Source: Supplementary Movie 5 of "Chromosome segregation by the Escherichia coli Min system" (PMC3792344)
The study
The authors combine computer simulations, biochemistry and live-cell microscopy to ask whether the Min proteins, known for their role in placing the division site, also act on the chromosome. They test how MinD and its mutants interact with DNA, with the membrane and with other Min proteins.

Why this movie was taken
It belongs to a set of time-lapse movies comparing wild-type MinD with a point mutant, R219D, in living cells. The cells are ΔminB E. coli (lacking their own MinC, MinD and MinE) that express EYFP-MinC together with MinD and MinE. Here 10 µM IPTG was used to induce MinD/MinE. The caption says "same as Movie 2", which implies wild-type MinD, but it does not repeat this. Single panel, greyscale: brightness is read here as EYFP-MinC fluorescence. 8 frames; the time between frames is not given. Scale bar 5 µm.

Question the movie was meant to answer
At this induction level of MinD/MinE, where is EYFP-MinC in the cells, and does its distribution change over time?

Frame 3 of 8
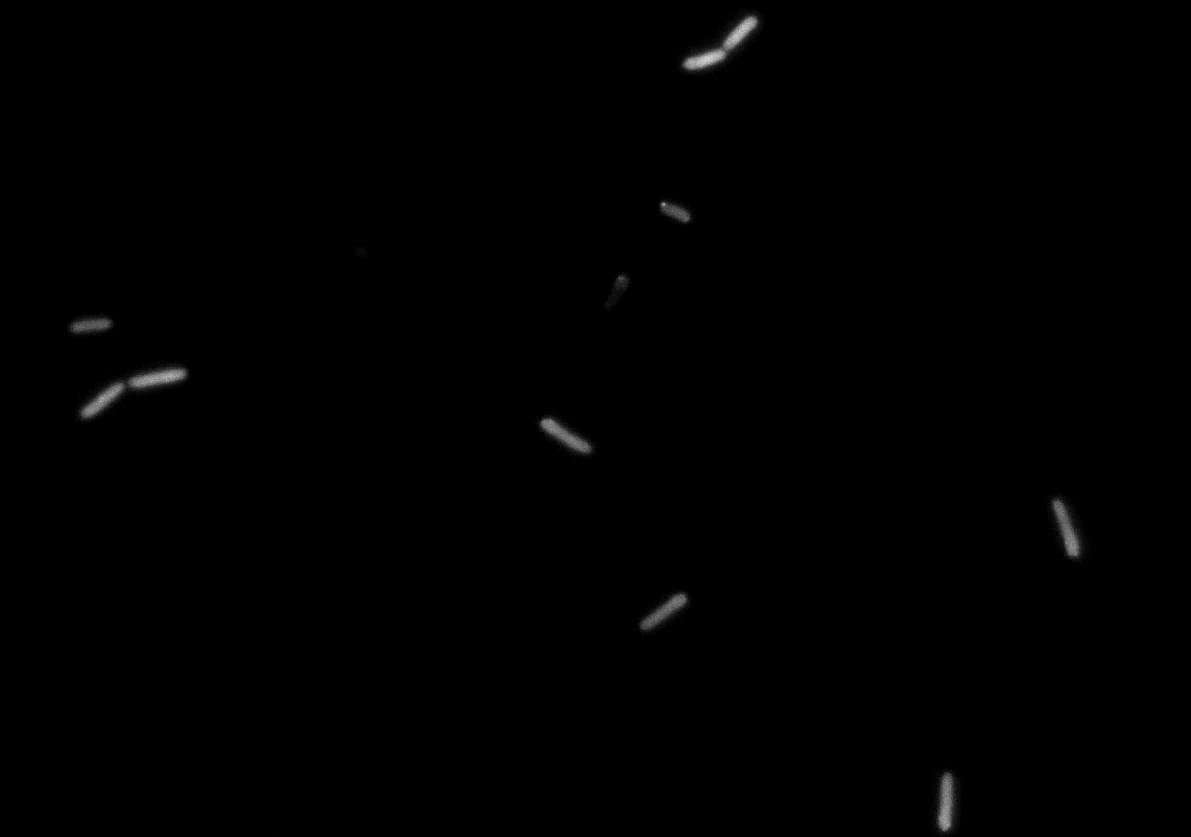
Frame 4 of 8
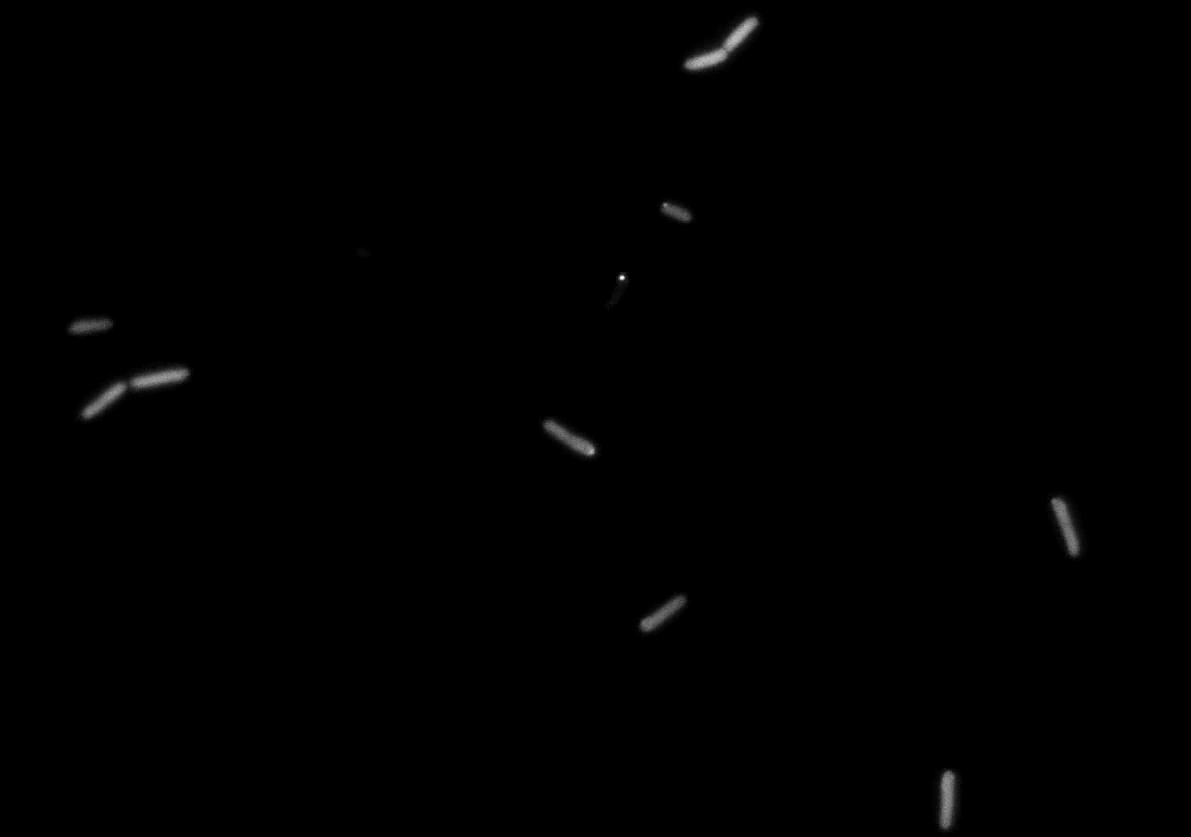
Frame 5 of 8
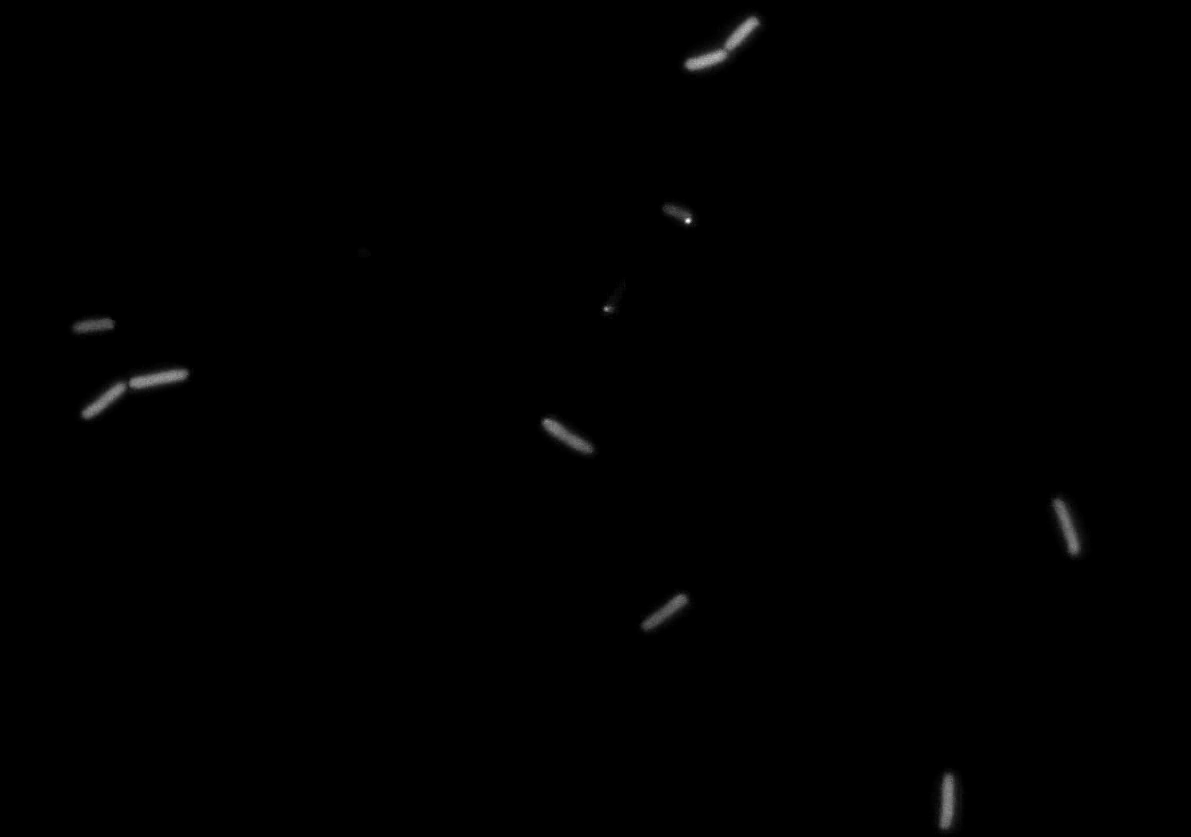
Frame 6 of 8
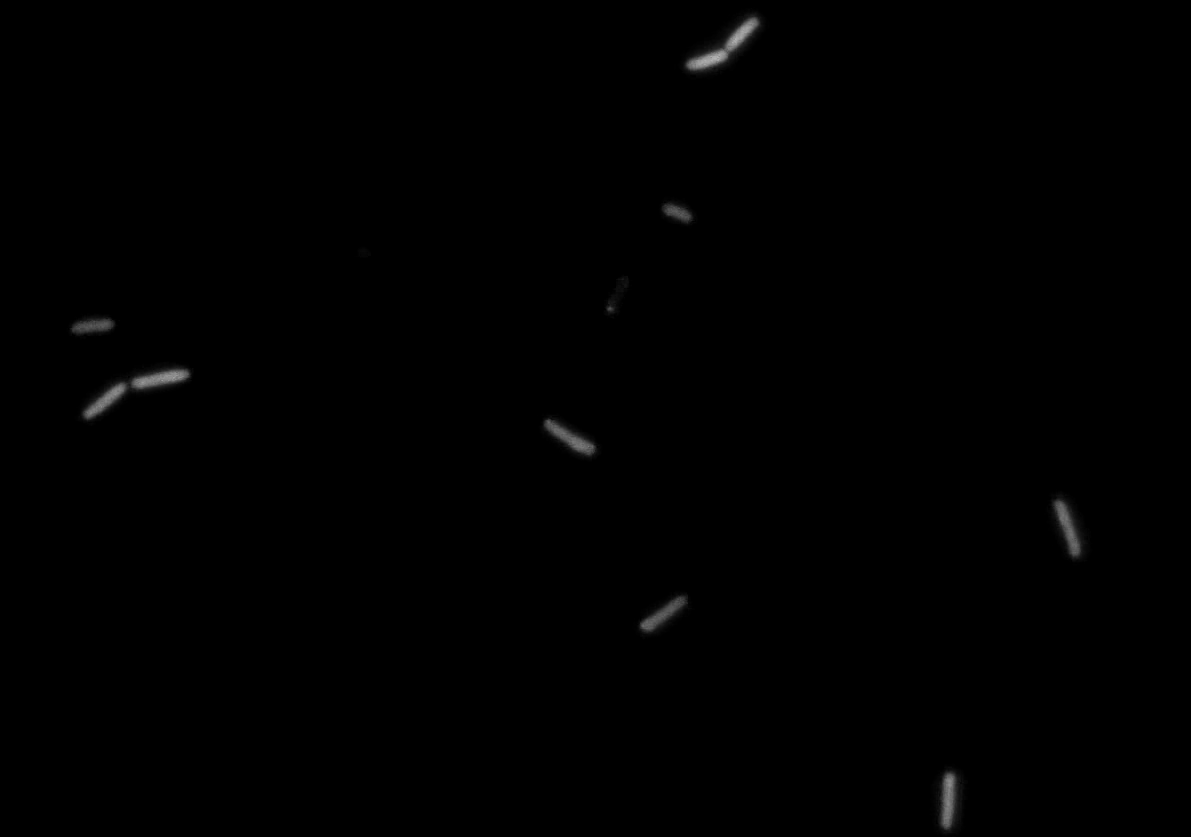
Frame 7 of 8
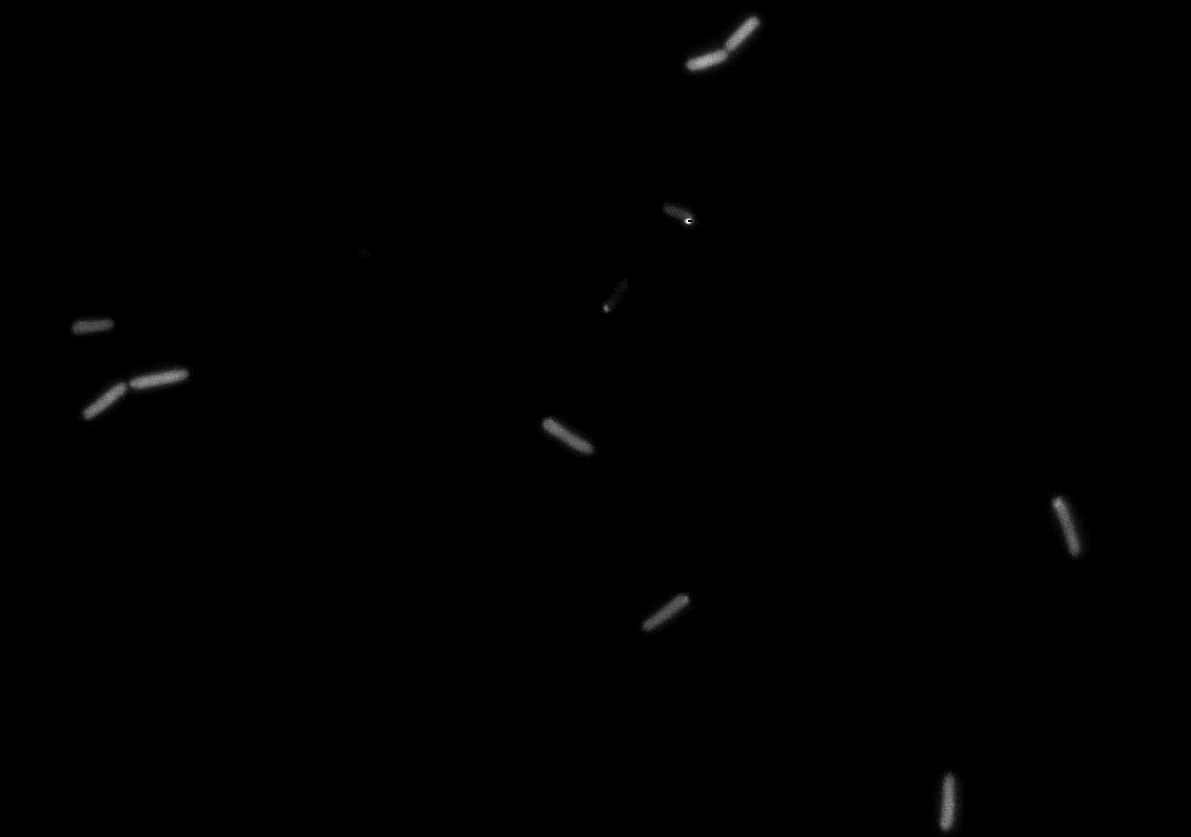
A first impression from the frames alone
Pulsed condensation at one pole, with emptying and refilling of the cell body. Seen: a faint pinpoint at one pole in frames 3-4, an intense focus at the opposite pole in frames 5 and 7 with a dimmer body, and a nearly even, brighter body in frames 6 and 8. No matching focus forms at the other pole in frames 6 or 8. Known: textbook Min oscillation alternates between poles, and reconstituted systems with limited MinD can show local bursts of MinD binding followed by MinE-driven release. Inference: this cell may cycle between a dispersed pool and a single polar site, a pulse mode distinct from the shallow swings in the longer rods. The main alternative is pole-to-pole switching missed by sparse sampling.

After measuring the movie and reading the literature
Uneven pulsing of MinC in one cell
In one short E. coli cell the division inhibitor MinC twice gathered into a bright dot at one end while the rest of the cell dimmed and then refilled, but smaller dots had formed at the other end earlier, so with eight frames this could be a lopsided form of the known Min oscillation or separate bursts, and the movie cannot decide between them.

MinC rides on MinD, which normally moves between the poles of E. coli. The first reader saw a short cell in which EYFP-MinC gathered repeatedly at one pole, emptied the body and then spread out again, and suggested a pulse mode with a single polar site.

What cannot be tested here comes first: there is no MinD label, and about 15 s between frames (stated for Movie 2, inherited by Movie 5) is too slow to see whether the other pole fills in between.

The observation holds, in one cell. After registration and bleach correction its total stays within 6% of the first frame, so signal moves within the cell. In frames 5 and 7 pole B holds 42% and 51% of the signal, against 22% in frame 1, and the opposite half of the body falls by about 35% and 45%; in frames 6 and 8 it is back. The frame 7 focus is saturated, which only makes it an underestimate.

The interpretation is partly supported. Against a single site, the same cell has smaller foci at pole A in frames 3 and 4. Three of four longer single cells change side at every frame step, and the fourth in 4 of 7; their apparent 30 s period equals the spacing of the two B pulses. In favour of pulses, no focus appears at A in frames 6 and 8. The signal leans slightly to A then, mainly because B is low, but the lean is about the size of the scatter in control cells, so alternation there is not shown.

Movie 2, at higher induction, adds weight to pulses: of 8 short cells, 2 show one isolated end focus with body dimming, 2 show foci at more than one site and 4 show none. The evidence is mixed: one cell recovers incompletely, and another forms foci with hardly any dimming. In Movie 4 (R219D) none of 9 cells read shows foci, but its induction is not matched to this movie.

I put lopsided, irregular cycling at about 50% and nucleation pulses at about 35%. The two may coexist.

The paper uses this movie as the reference against which Movie 2 is called aberrant. The passages read and Figs 4-6 do not describe or plot EYFP-MinC pulses. The nearest work opened describes MinD clusters that appear and vanish at random in PE-lacking cells, modelled as discharge of the cytosolic pool; stochastic switching in cells below 2.7 µm is also known. What remains is one cell with the same kind of behaviour, seen with EYFP-MinC near the poles. Second-scale imaging of short cells would decide.

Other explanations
1. Nucleation pulses: a dispersed pool discharges into one cluster, MinE dissolves it, the pool refills (about 35%). For: no focus at A in frames 6 and 8; 2 of 8 short Movie 2 cells do this once (end-third fraction .25 to .47 to .31 and .27 to .53 to .24; median pixel 20.6 to 16.2 to 19.8 and 22.8 to 16.1 to 19.3). Against: in the target, A also has foci, so there is no single site; recovery in the second Movie 2 cell is incomplete (19.3 of 22.8); in the third (x 806, y 28) foci come and go with hardly any body dimming (about 17-22 throughout); Movie 2 has higher induction.
2. Focus at A missed between frames: cannot be excluded; part of the main account.
3. Clustering caused by overexpression or by the EYFP tag: may contribute to either; no test here. The supplement calls Movie 2 localisation aberrant from high induction.
4. Display, saturation or bleaching artefact (<5%): target total conserved within 6%, other objects' totals agree within about 2% SD; saturation only underestimates the frame 7 focus.

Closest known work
Nearest opened: PMC1484588 (Fange and Elf 2006; passages). Same: tight MinD clusters appear and disappear at random on a minute timescale, modelled as local discharge of the cytosolic pool, which then recovers. Differs: PE-lacking cells, random positions, MinD. Left as new: EYFP-MinC in a ΔminB strain not described as lipid-deficient, near poles, in one cell here.
- PMC11613459 (2024; passages): reports that Fischer-Friedrich et al. 2010 saw stochastic switching between poles below 2.7 µm. Same: short cell, irregular visits. Differs: MinD; no compact focus in the passages read.
- PMC3854456 (2013; passages): simulates stochastic switching in short cells with overexpressed MinD and MinE; mentions the PE-minus spots.
- PMC7276532 (2020; passages): high MinE-eYFP induction gives immobile clusters or irregular oscillations.
- Not available: PMC2851992, PMC3049411, PMC5927839. The reconstituted burst state is a lead only.

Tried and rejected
First crops missed the target and were corrected. Drift of about 5 px was registered out. Display scaling, saturation and bleaching as cause of the dimming: rejected. My earlier claim that the lean to A in frames 6 and 8 clearly exceeds control jitter is withdrawn: it is similar to control extremes. Movie 4 is an imperfect control, since its legend points to 30 µM IPTG, not 10. A Gaussian fit of a broad cap (cell 8, frame 6) failed. Two large drifting spots in Movie 2 were not used.

